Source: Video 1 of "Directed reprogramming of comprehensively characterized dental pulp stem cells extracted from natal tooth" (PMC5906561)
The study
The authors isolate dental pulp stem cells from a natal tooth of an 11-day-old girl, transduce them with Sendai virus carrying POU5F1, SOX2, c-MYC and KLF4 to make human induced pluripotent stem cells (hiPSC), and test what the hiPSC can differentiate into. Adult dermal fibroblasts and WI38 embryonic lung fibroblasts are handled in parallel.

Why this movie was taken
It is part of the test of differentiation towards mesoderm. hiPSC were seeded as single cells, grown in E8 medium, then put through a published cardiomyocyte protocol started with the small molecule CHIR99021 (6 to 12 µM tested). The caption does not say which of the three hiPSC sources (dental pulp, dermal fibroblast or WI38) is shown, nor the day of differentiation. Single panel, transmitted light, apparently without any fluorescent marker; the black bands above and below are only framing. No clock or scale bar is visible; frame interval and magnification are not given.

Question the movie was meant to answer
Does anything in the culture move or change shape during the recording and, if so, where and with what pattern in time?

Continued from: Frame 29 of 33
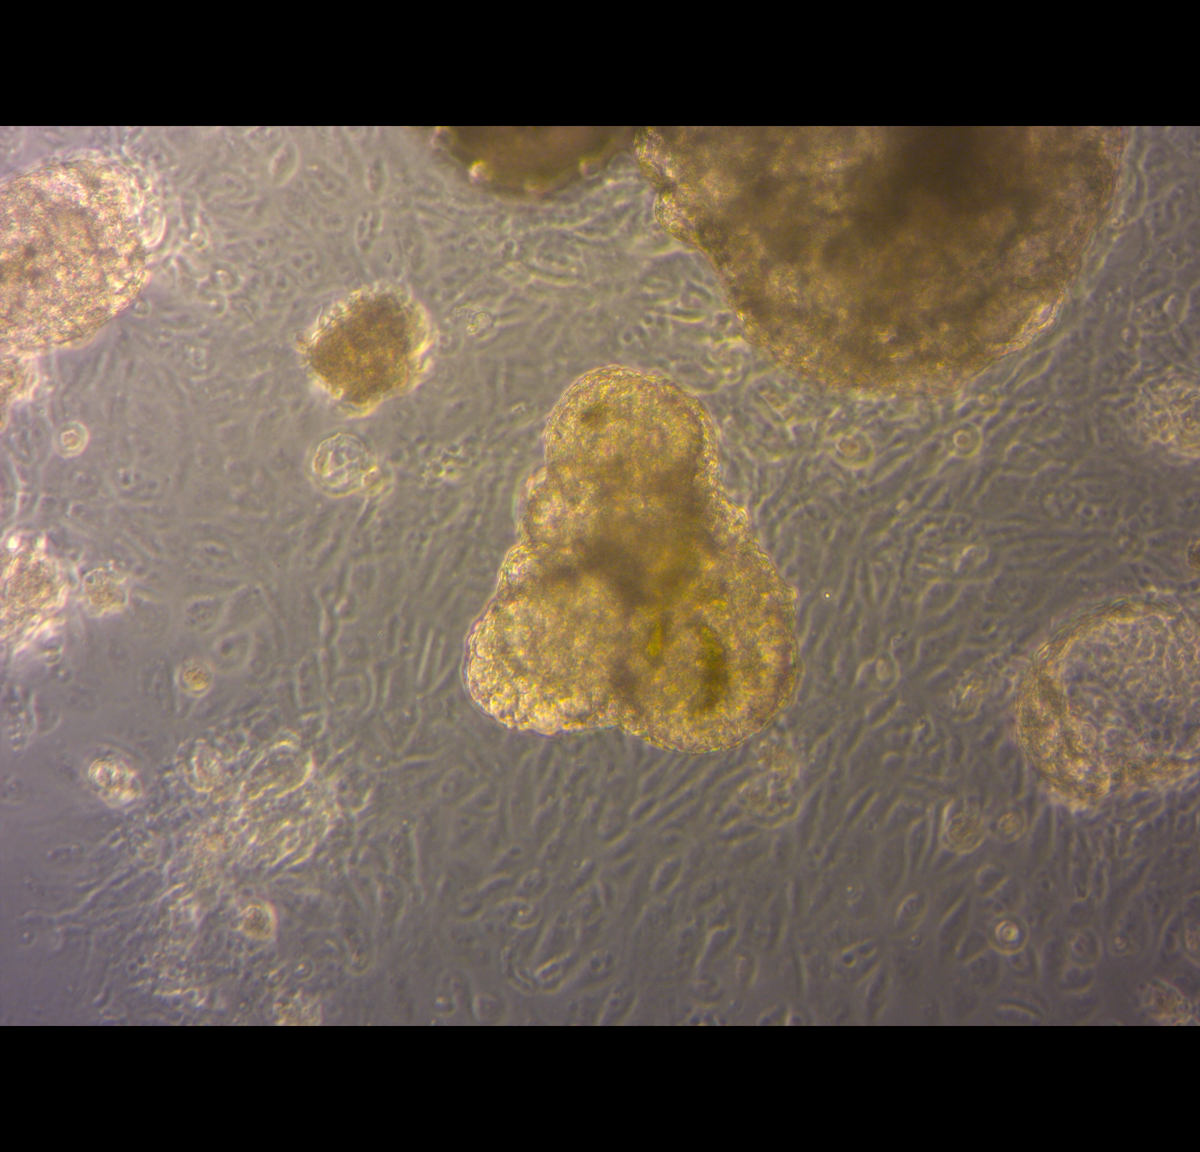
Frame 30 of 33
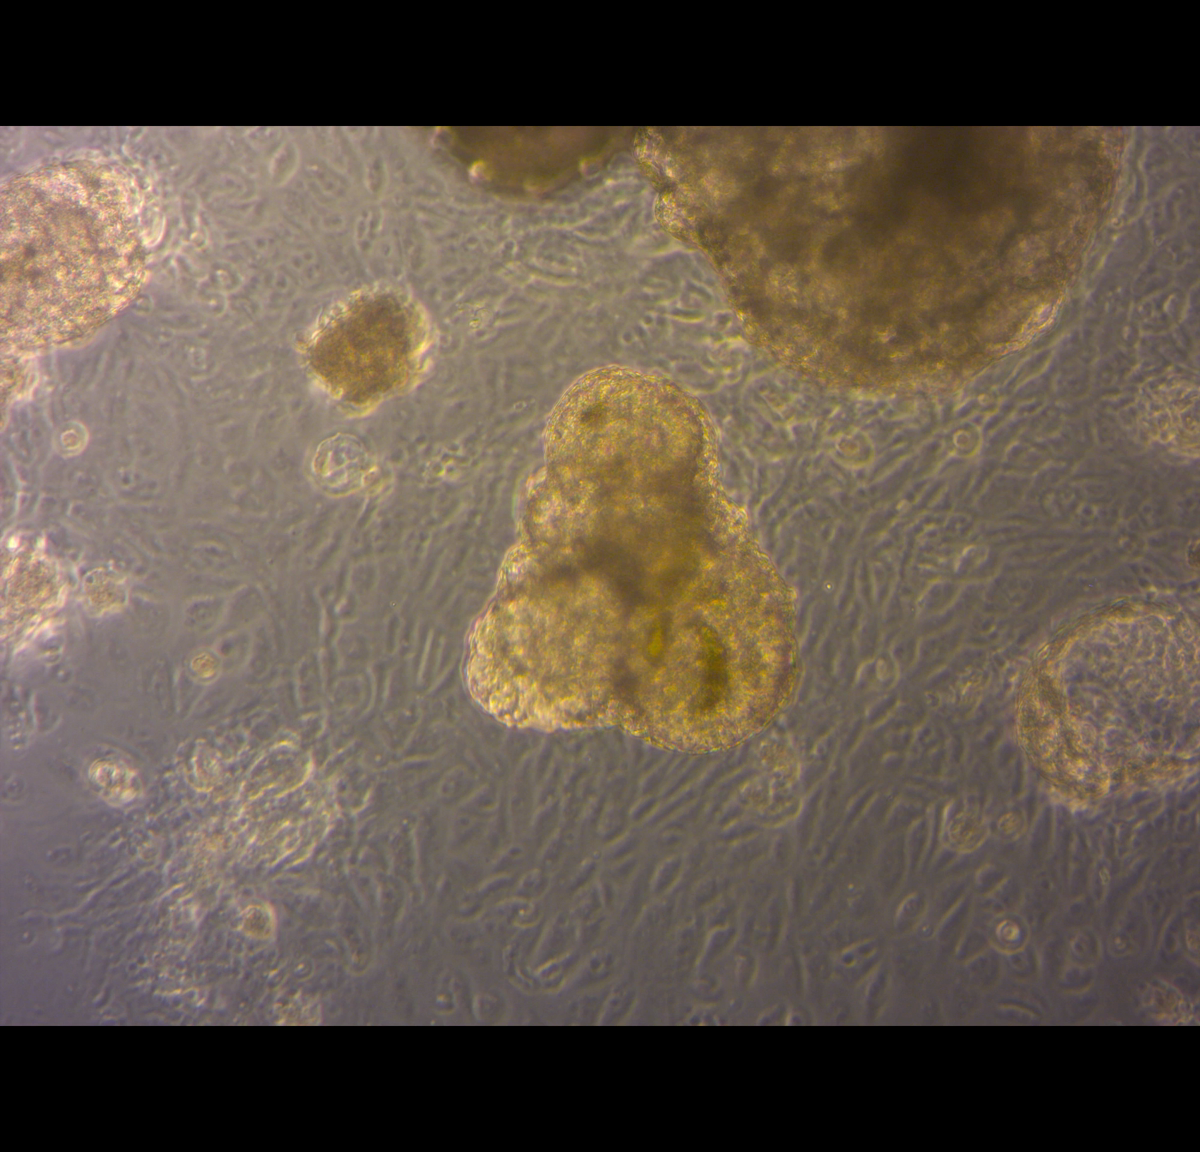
The three-lobed aggregate gives a slight local movement: the underside of its lower-left lobe lifts a little and the lower lobes shift faintly, while the upper lobe and the right flank hold. Earlier movements also opened with this lobe lifting before the upper lobe rose, so this could be the very start of another contraction. The shift is only a fraction of those, and without growth or a return I would not count it as a beat. The compact cluster and the spindle cells around it stay fixed.

The small cell at lower left still heads toward the ring-like neighbour, covering slightly less ground than in the steps before. The current may be weakening, or the cell may have sunk into slower fluid near the sheet. The granular clump beyond the compact cluster drifts slightly on and loses its rounded outline, probably by turning or changing height.

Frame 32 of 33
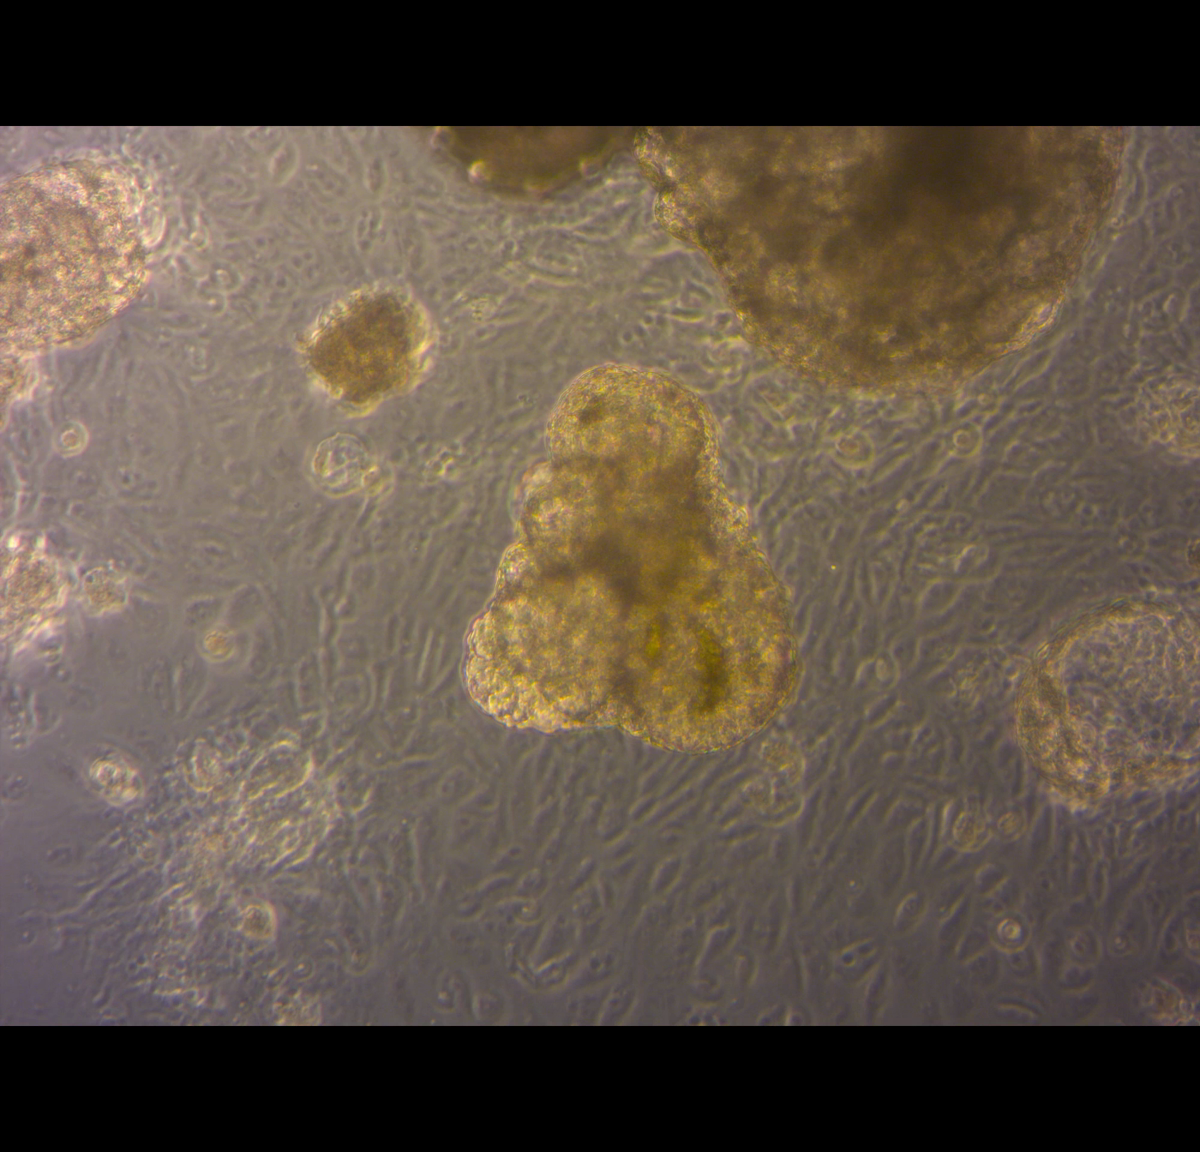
The three-lobed aggregate makes a sixth movement, caught here in two stages. First the lower-left lobe's lift grows, the waist draws in and the junction between the lobes shifts toward that lobe; then the lower-left lobe mostly settles back while the crown of the upper lobe rises, its base draws in and the notch above the middle lobe sharpens. So the deformation passes from the lower lobe to the upper one, in the order earlier movements suggested. A contraction that starts low in the mass and spreads, or a lower region pulling passively on the upper one, could give this order. No return of the upper lobe is visible yet. The compact cluster and attached spindle cells stay fixed.

The small cell at lower left moves on in still shorter steps, about half its width each, and its outline softens, so it has probably turned or changed height. The granular clump beyond the compact cluster has also nearly stopped, which makes a weakening current more plausible. The aggregate's movement is no smaller for it, so flow is an unlikely driver.

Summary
This is a mixed differentiation culture. Dense, multilayered aggregates of hiPSC progeny sit on an aligned sheet of fibroblast-like cells. If some are cardiomyocytes, calcium entry would shorten their sarcomeres, and gap junctions would make a cluster twitch as one.

The three-lobed aggregate deforms and recovers repeatedly, by about 1% of its width. Its lower-left lobe lifts, the junction between the lobes shifts toward it, and the upper lobe slides sideways and then rises. It is deformed in frames 3, 8–14, 18–19, 24, 27 and 31–32, and at or close to its resting shape in 1–2, 4–7, 15–17, 20–23, 25–26 and 28–30. Most changes take one or two frames, but the shape is nearly held from 9 to 13. The compact cluster, the thin-centred aggregate and the spindle cells show no such movement.

The medium carries loose cells and debris past the aggregate and slows steadily. A round cell low in the field moved about two diameters by frame 5, then barely advanced; the clump passing the compact cluster slowed almost to a stop between 17 and 32.

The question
Largely answered. One structure moves actively-looking and reversibly: the three-lobed aggregate, in six episodes, five of them seen to return. Its lobes move against one another along the same paths each time, neighbours stay still, and the movement is as large in 24 and 32 as in 9 although the current has weakened. Contraction is therefore the best explanation, and rigid rocking or flow a poor one. Cardiac identity is not shown, because the movie has no marker and other contractile cells could shorten too. The pattern in time is irregular as sampled, and no rate can be given without the frame interval. Published human iPSC-cardiomyocytes beat about 12–66 times a minute and stay fully contracted for at most about 30 ms (PMC3984432), so the hold from 9 to 13 may be successive beats caught at a similar phase, or a sustained contraction. No synchrony with another cluster is seen. In the same paper's Video 3, an aggregate's lobe also deflects and returns intermittently beside still neighbours.

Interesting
1. The lower-left lobe leads and the upper lobe follows (8 to 9, 18 to 19, 30 to 32). Contraction may start low in the mass and spread, or the lower part may simply pull the upper. My confidence is moderate in the order and low in the cause. Fast calcium imaging of the aggregate would separate the two, and blebbistatin would test whether myosin drives it.

2. The ring-like neighbour was not fixed. It stayed put until about frame 12, then crept about a fifth of its diameter toward the compact cluster by frame 27 and stopped, while its contents came to look clear and vesicle-like. The slide is clear; a push from the passing clump, swelling, dying cells or a small cyst are guesses. Viability dyes and focal stacks would help.

3. The thin-centred aggregate has a dense rim around a pale, cobbled centre throughout and never twitches. It could be an epithelial cyst, meaning mixed fates, or simply thinner tissue. I am moderately sure of the structure, not of its identity. Sections stained for E-cadherin, SOX17 and cardiac troponin T would test this.

